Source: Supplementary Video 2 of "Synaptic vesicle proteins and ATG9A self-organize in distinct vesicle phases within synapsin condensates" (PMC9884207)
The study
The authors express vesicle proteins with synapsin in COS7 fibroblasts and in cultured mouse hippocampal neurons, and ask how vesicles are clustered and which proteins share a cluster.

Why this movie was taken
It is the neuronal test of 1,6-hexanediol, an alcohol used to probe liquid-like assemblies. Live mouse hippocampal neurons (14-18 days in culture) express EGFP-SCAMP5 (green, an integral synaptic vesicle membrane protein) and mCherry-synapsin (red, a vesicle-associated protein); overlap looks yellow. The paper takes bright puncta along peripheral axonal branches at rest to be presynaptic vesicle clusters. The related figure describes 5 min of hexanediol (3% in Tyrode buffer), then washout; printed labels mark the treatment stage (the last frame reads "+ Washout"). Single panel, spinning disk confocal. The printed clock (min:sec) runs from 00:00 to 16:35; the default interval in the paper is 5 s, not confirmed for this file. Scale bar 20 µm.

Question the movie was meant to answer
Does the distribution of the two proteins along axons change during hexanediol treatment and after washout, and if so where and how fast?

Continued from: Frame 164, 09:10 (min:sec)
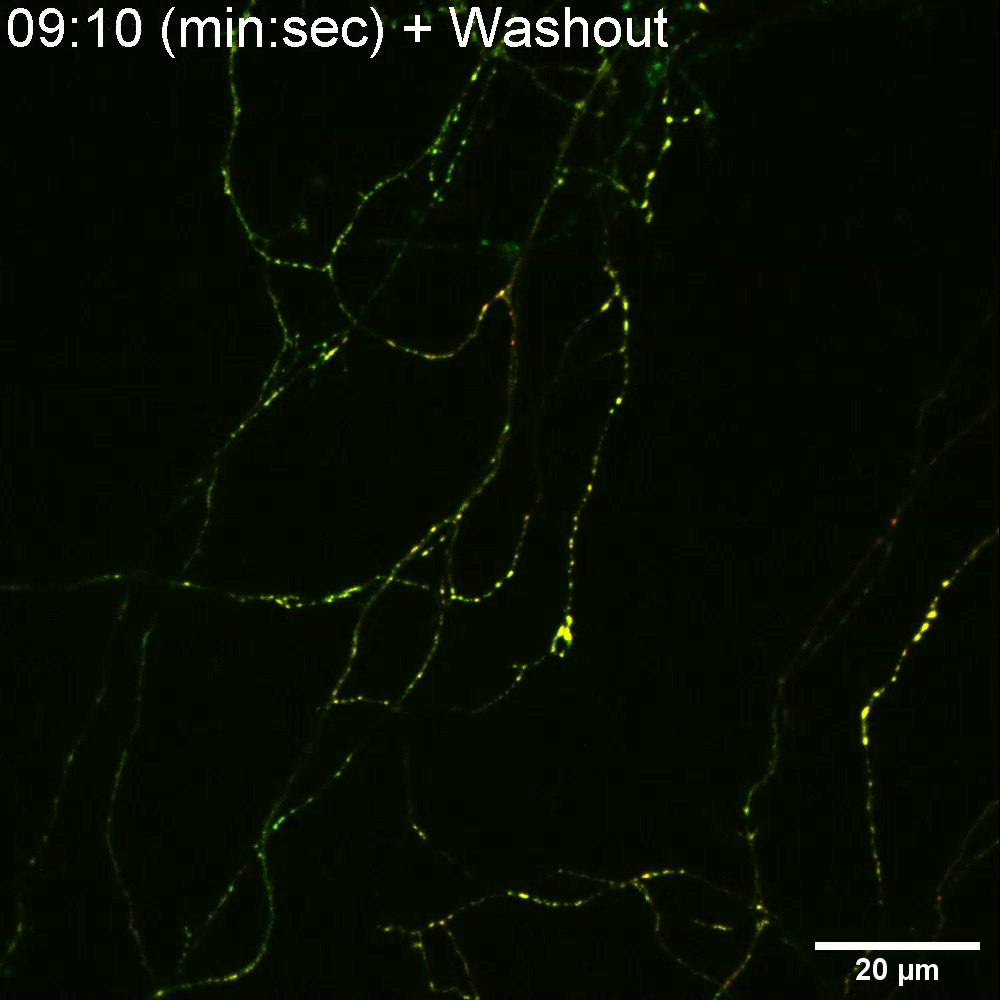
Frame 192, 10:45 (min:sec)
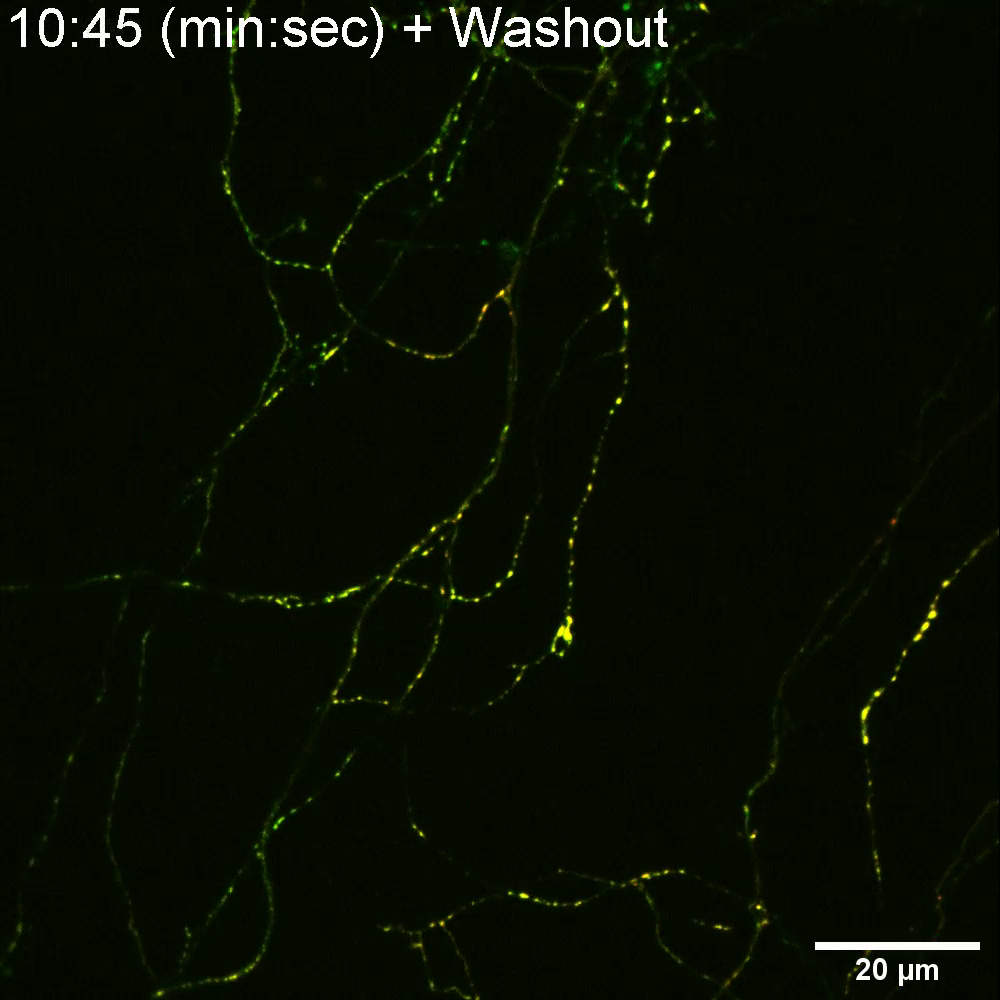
The axons hold their rebuilt vesicle clusters, with little further gathering over these 95 s, now more than five and a half minutes into washout. Beads on the branch above the loop, the curved axon and most of the right-hand axon keep their spacing and still contain both SCAMP5 and synapsin, and the loop and large accumulations are unchanged.

On the thin stretch below the right-hand accumulations one bead does move: within about 35 s from 09:30 it slides some 3.5 µm outward toward the bead at the far end, then stops about 1.7 µm short and stays separate. A whole cluster can therefore travel as a unit without losing its vesicles, and two clusters this close need not fuse. Anchoring or narrow stretches of axon may keep them apart. Such persistence makes a brief osmotic beading less likely, but a lasting change in axon shape would look the same.

The synapsin-rich spot on the thick process creeps about 7 µm farther in its first minute, then fades from view, probably behind or below other branches. The spot climbing the lower branch also passes the crossing there and stops a few micrometres short of the thick process. The junction and the fixed spot near the right-hand axon remain synapsin-rich, so neither has visibly equilibrated with the vesicle clusters.

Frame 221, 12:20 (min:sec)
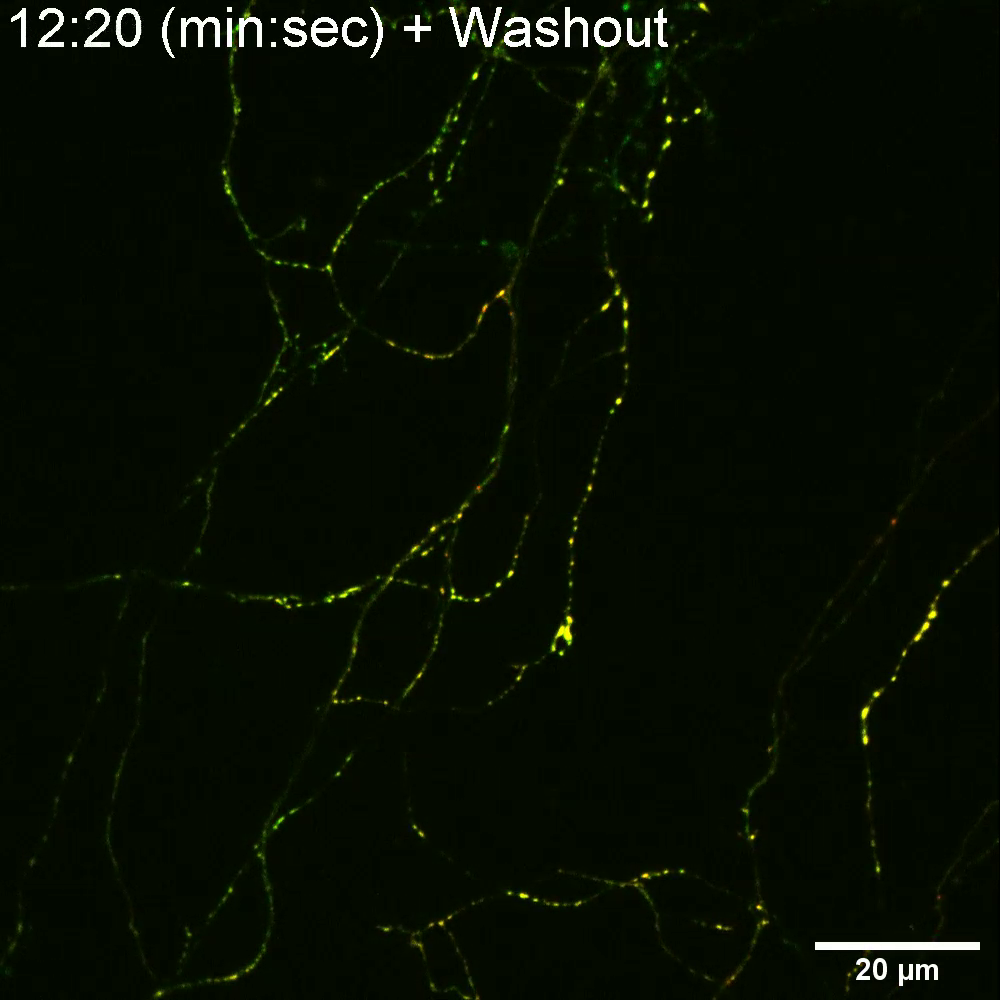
The axons hold their rebuilt vesicle clusters more than seven minutes into washout, with no general further gathering or fusion over these 95 s. Beads above the loop, on the curved axon and in the large accumulations keep their spacing and both proteins, as expected for anchored clusters or fixed swellings of the axon.

Local exchange continues. At the far end of the thin stretch below the right-hand accumulations, the mobile bead backs away by almost 2 µm and loses about a third of its signal, while the end bead gains a similar amount. Vesicles have probably passed from one cluster to the other without the clusters fusing; in other cultured hippocampal axons too, vesicles freed from clusters exchange between sites (PMC2908741). A synapsin-rich spot also sits just beside the thin process to the left from 12:05, too sudden to be local gathering, so it is more likely a passing packet.

The synapsin-rich carrier on the thick process comes back into view by 11:00 and moves steadily to about 20 µm beyond where it was at 09:10. Its path and pace, again about 0.1 µm/s, are continuous, so it is the same carrier in slow transport.

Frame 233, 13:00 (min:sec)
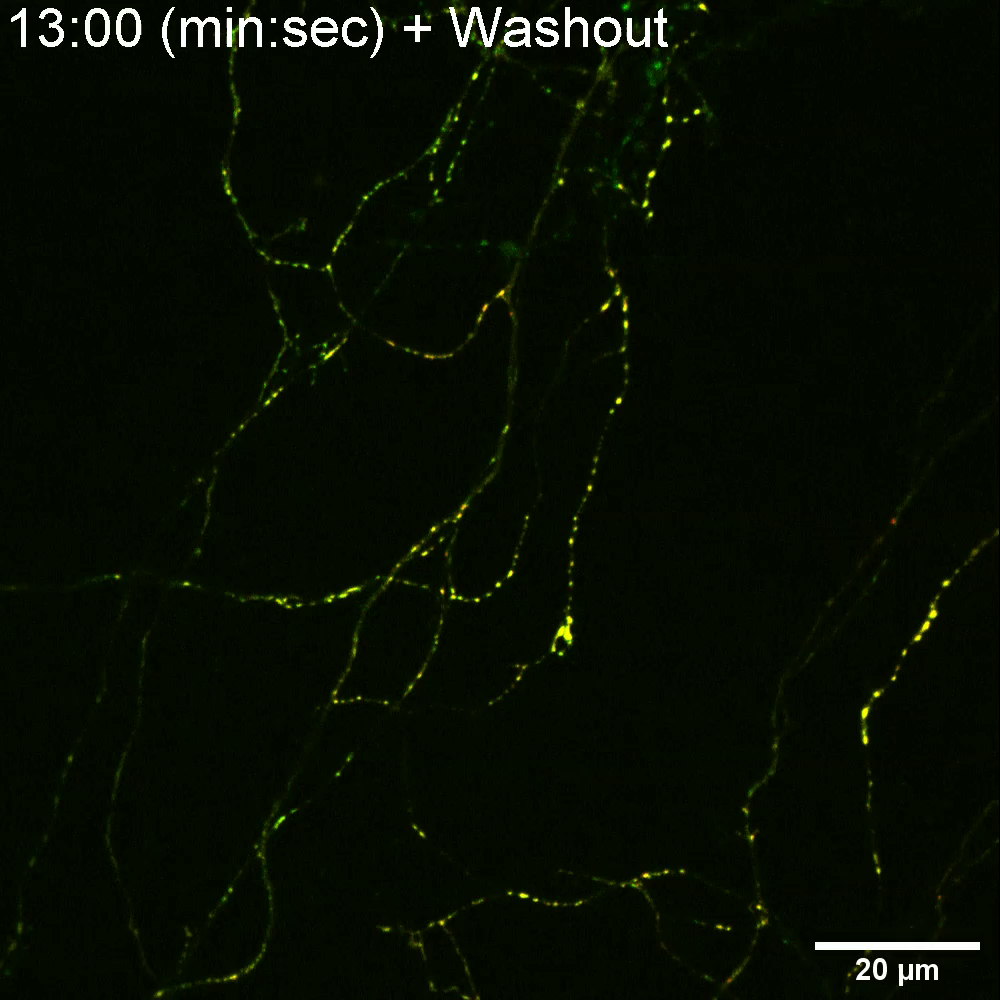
The axons hold their rebuilt vesicle clusters almost eight minutes into washout, with no net gain, loss or fusion over these 40 s. Beads above the loop and in the right-hand accumulations keep their spacing and both proteins, so the contacts or axon swellings that hold them are stable at this timescale.

Small clusters at the edges are less settled. The bead at the far end of the thin right-hand stretch stays, but its mobile neighbour returns almost 2 µm toward it, again without fusing, so this cluster shuttles back and forth as a unit. In other hippocampal axons vesicles freed from clusters move in bouts of about 1 µm driven by actin (PMC7578807), which could also apply here. On the thin process to the left, the spot beside it is gone by 12:30, so it was a packet passing through or out of focus; from 12:45 a separate bead with both proteins appears on the process itself.

The synapsin-rich carrier on the thick process advances about 3 µm, just under 0.1 µm/s, and reaches a vesicle bead, where it becomes hard to tell apart. The fixed synapsin-rich spot near the right-hand axon stays put without losing signal, so it does not release its synapsin.

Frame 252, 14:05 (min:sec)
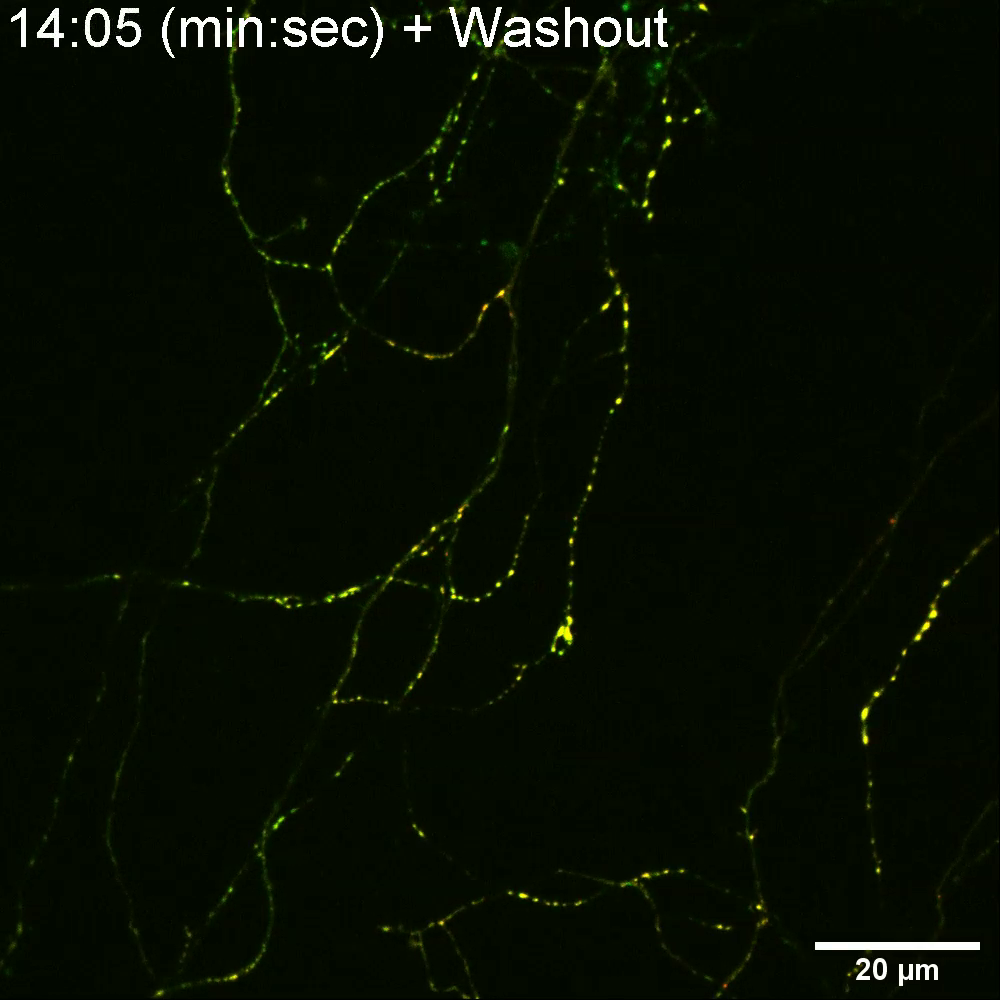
The axons hold their rebuilt vesicle clusters nine minutes into washout, with no net regathering, loss or fusion over these 65 s. Beads above the loop, on the curved axon and in the right-hand accumulations keep their spacing and still carry both SCAMP5 and synapsin. The two late-forming beads, at the far end of the thin right-hand stretch and on the process to its left, also stay, although the mobile neighbour of the first moves away by almost 2 µm again. Any exchange of vesicles between most neighbours must therefore be balanced or slow, but fixed axon swellings would also hold beads in place.

A faint SCAMP5-rich streak on the strand left of the right-hand axon fades within about 10 s, perhaps a membrane packet moving on or slipping out of focus. On the thick process, the synapsin-rich carrier has stopped at the vesicle bead it reached and stays there. The synapsin-rich point about 5 µm away on the branch below is a second carrier, the one that climbed that branch and has been parked there for several minutes. Slow carriers of this kind thus alternate between creeping and long pauses. The junction and the fixed spot remain synapsin-rich.

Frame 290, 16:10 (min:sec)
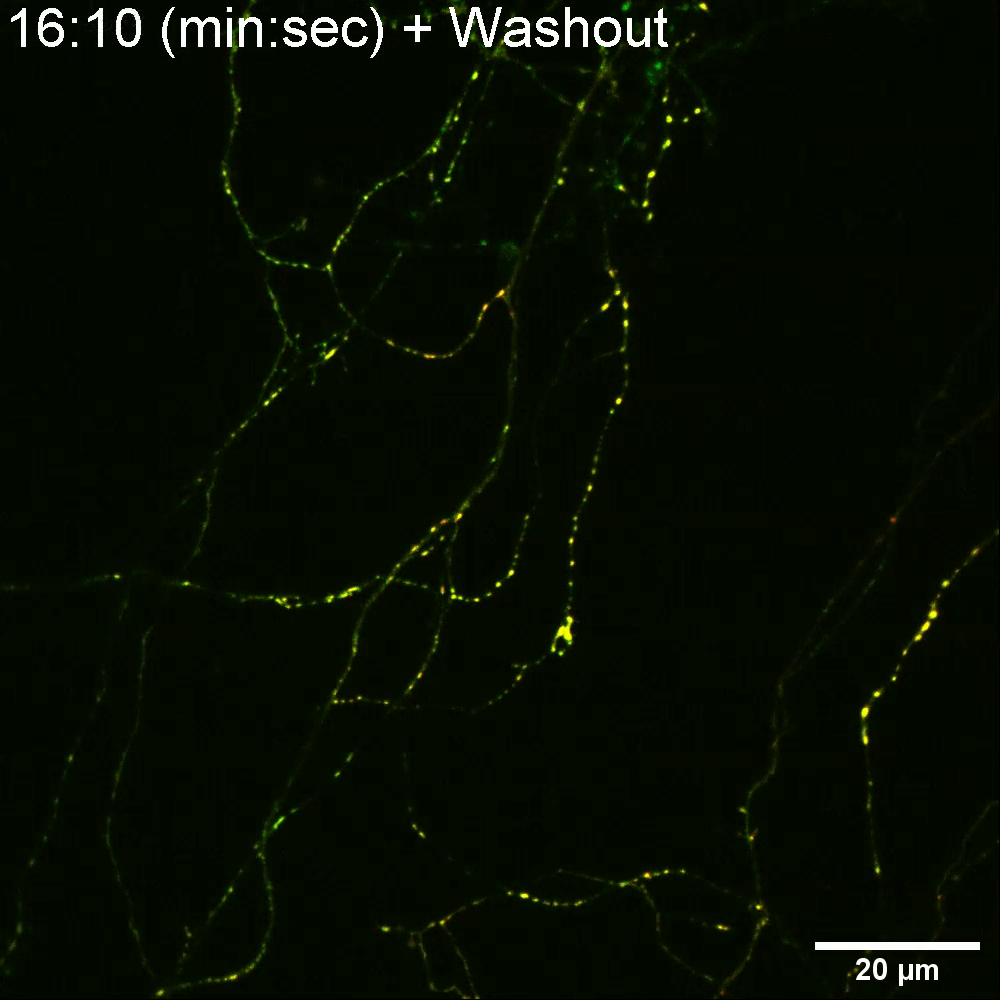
The axons hold their rebuilt vesicle clusters eleven minutes into washout, with no general regathering, loss or fusion over these 125 s. Beads above the loop, on the curved axon and in the right-hand accumulations keep their spacing and still carry both SCAMP5 and synapsin, and the bead at the far end of the thin right-hand stretch persists. Recovery therefore seems to have ended in a stable array of small clusters, held either by re-formed contacts or by fixed axon swellings.

The late bead on the thin process to the left dims gradually in both proteins, by roughly a fifth, and becomes slightly forked by 15:40. Some vesicles may have left, so it is less securely retained than the older beads, though slight defocus could contribute.

The synapsin-rich carrier parked on the branch below the thick process starts moving again at about 14:25 and climbs some 5 µm to the branch point within a minute. There it meets the first carrier, which had stopped at a vesicle bead, and by 16:10 one synapsin-rich spot has moved 2-3 µm on along the continuing process. Which of the two it is cannot be told. The junction and fixed spot remain synapsin-rich.

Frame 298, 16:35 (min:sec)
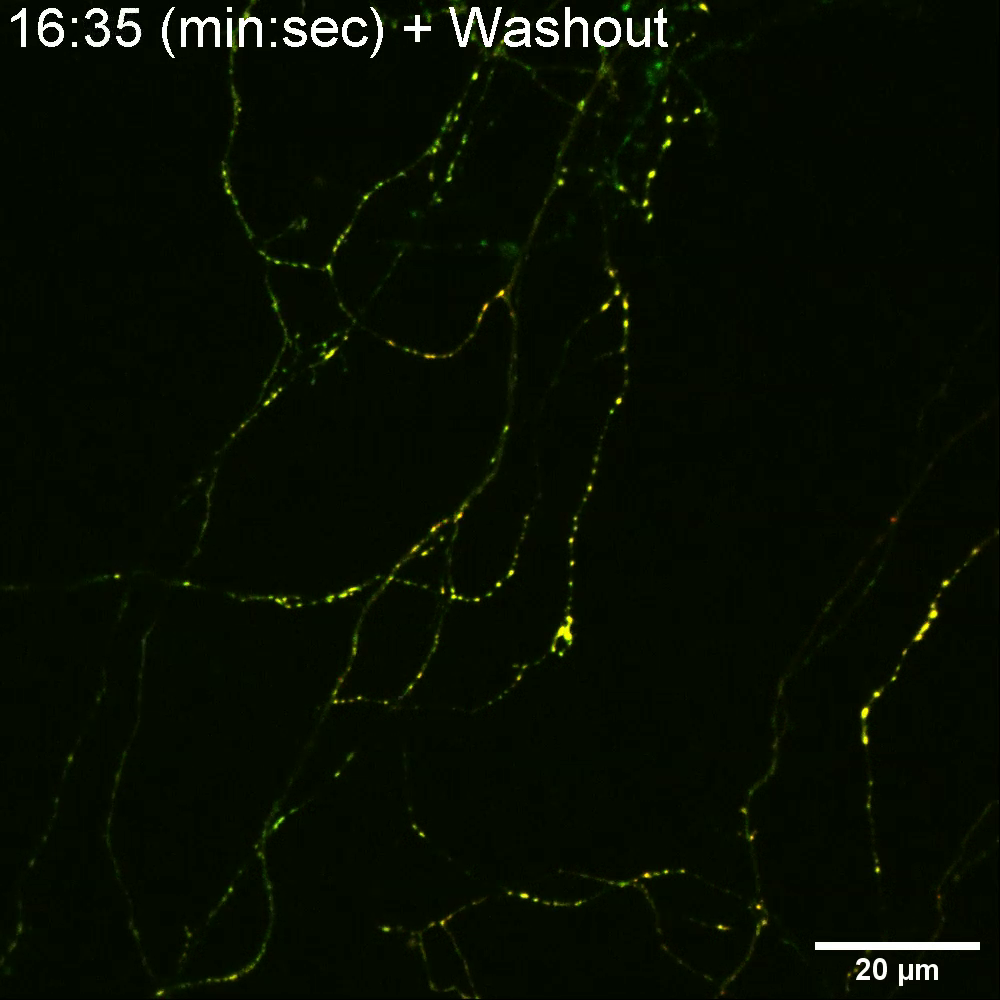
The axons end the recording with their rebuilt vesicle clusters in place, about eleven and a half minutes into washout. Over these last 25 s, beads above the loop, on the curved axon and in the right-hand accumulations keep their spacing and both proteins, with no visible fusion or net gathering. The bead at the far end of the thin right-hand stretch also persists, and the fixed spot and the junction stay synapsin-rich.

Across the movie, SCAMP5 and synapsin leave the small clusters together within the first minute of hexanediol, synapsin spreading slightly more, while the large right-hand accumulations leak over the whole treatment with synapsin ahead. Both then regather within seconds of washout and settle over minutes. Reversible weak contacts between synapsin-coated vesicles explain this well. The axons finish with more, and smaller, beads than at rest, so recovery need not restore the original boutons, although most of the old bright sites hold a bead again. Synapsin-rich carriers moved both during hexanediol and after it, so transport survived. Osmotic or membrane effects on axon shape remain possible, and neither renewed contacts nor recovery of transmitter release was measured directly.

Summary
Presynaptic boutons hold transmitter vesicles in clusters without an enclosing membrane. From other work, synapsin helps gather them through weak multivalent contacts (PMC7801664). At rest (00:00), SCAMP5, marking vesicle membrane, and synapsin share discrete beads along the axons. Within 5 s of hexanediol (00:10), small clusters stretch along their branches. Over 45-60 s they largely disperse into the neighbouring axon, filling links and side branches, then change little. Synapsin spreads slightly more than SCAMP5. The large right-hand accumulations leak throughout treatment: the thin axon beyond them fills with synapsin first, then with both proteins. Fast transport continues: a synapsin-rich spot runs about 30 µm at roughly 0.6 µm/s (02:45-03:35). At washout (05:05), fine beads appear within 5 s; they sharpen until about 08:00 and mostly hold from 09:10 to 16:35. Many return at or near original positions, but several large clusters are replaced by rows of smaller ones. Reversible weak contacts explain this well; osmotic beading or altered axon shape could contribute.

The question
Yes, both distributions change. They spread from beads into the links and fine side branches, mainly within the first minute (00:10-00:45). The largest accumulations change shape and go on losing material to the axon until 05:00. Washout reverses this: fine beads within 5 s (05:05), rounder separate beads by 07:55, and a stable array at 10:45 and 16:35. Away from the large accumulations, bead contrast recovers about two thirds (synapsin) to three quarters (SCAMP5) of what it lost. Bead loss matched by link gain, and the later recovery, rule out bleaching as the main cause. The movie answers where and how fast clearly in this one field. It answers the mechanism only partly: there is no osmotic control or marker of axon shape, and hexanediol also inhibits kinases and phosphatases in vitro (PMC7948595). The paper's fibroblast movie supports reclustering, because vesicle clusters there also dissolve and reappear on washout without an axon.

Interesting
1. Clusters remember their places. About 84% of bright resting beads have a bead within 0.4 µm at 16:35, against 44% of random axon points. About 80% keep a weak local peak even in hexanediol, so a scaffold, a residual core or an axon swelling may hold the site. The return is fairly certain, the cause is not. Test with Bassoon and a membrane marker during washout.

2. The curved axon, near its junction with the thick process, becomes relatively richer in synapsin after washout (07:55 to 16:35 against 00:00). Synapsin rises above its resting level while SCAMP5 stays about level, so bleaching or loss of SCAMP5 alone is unlikely; synapsin probably gathers, or is delivered, without its full share of vesicles. Test with swapped fluorophores and another vesicle protein.

3. Synapsin runs ahead of SCAMP5 down the thin right-hand axon. From 00:45 to 02:20 it rises there by about 60% and SCAMP5 by about 10%; SCAMP5 follows later, and the excess disappears after washout. Hexanediol may free some synapsin from vesicles as well as vesicles from each other. The lead is clear on this one axon, its cause a guess. Test with photoactivatable synapsin and SCAMP5 in the same bouton.

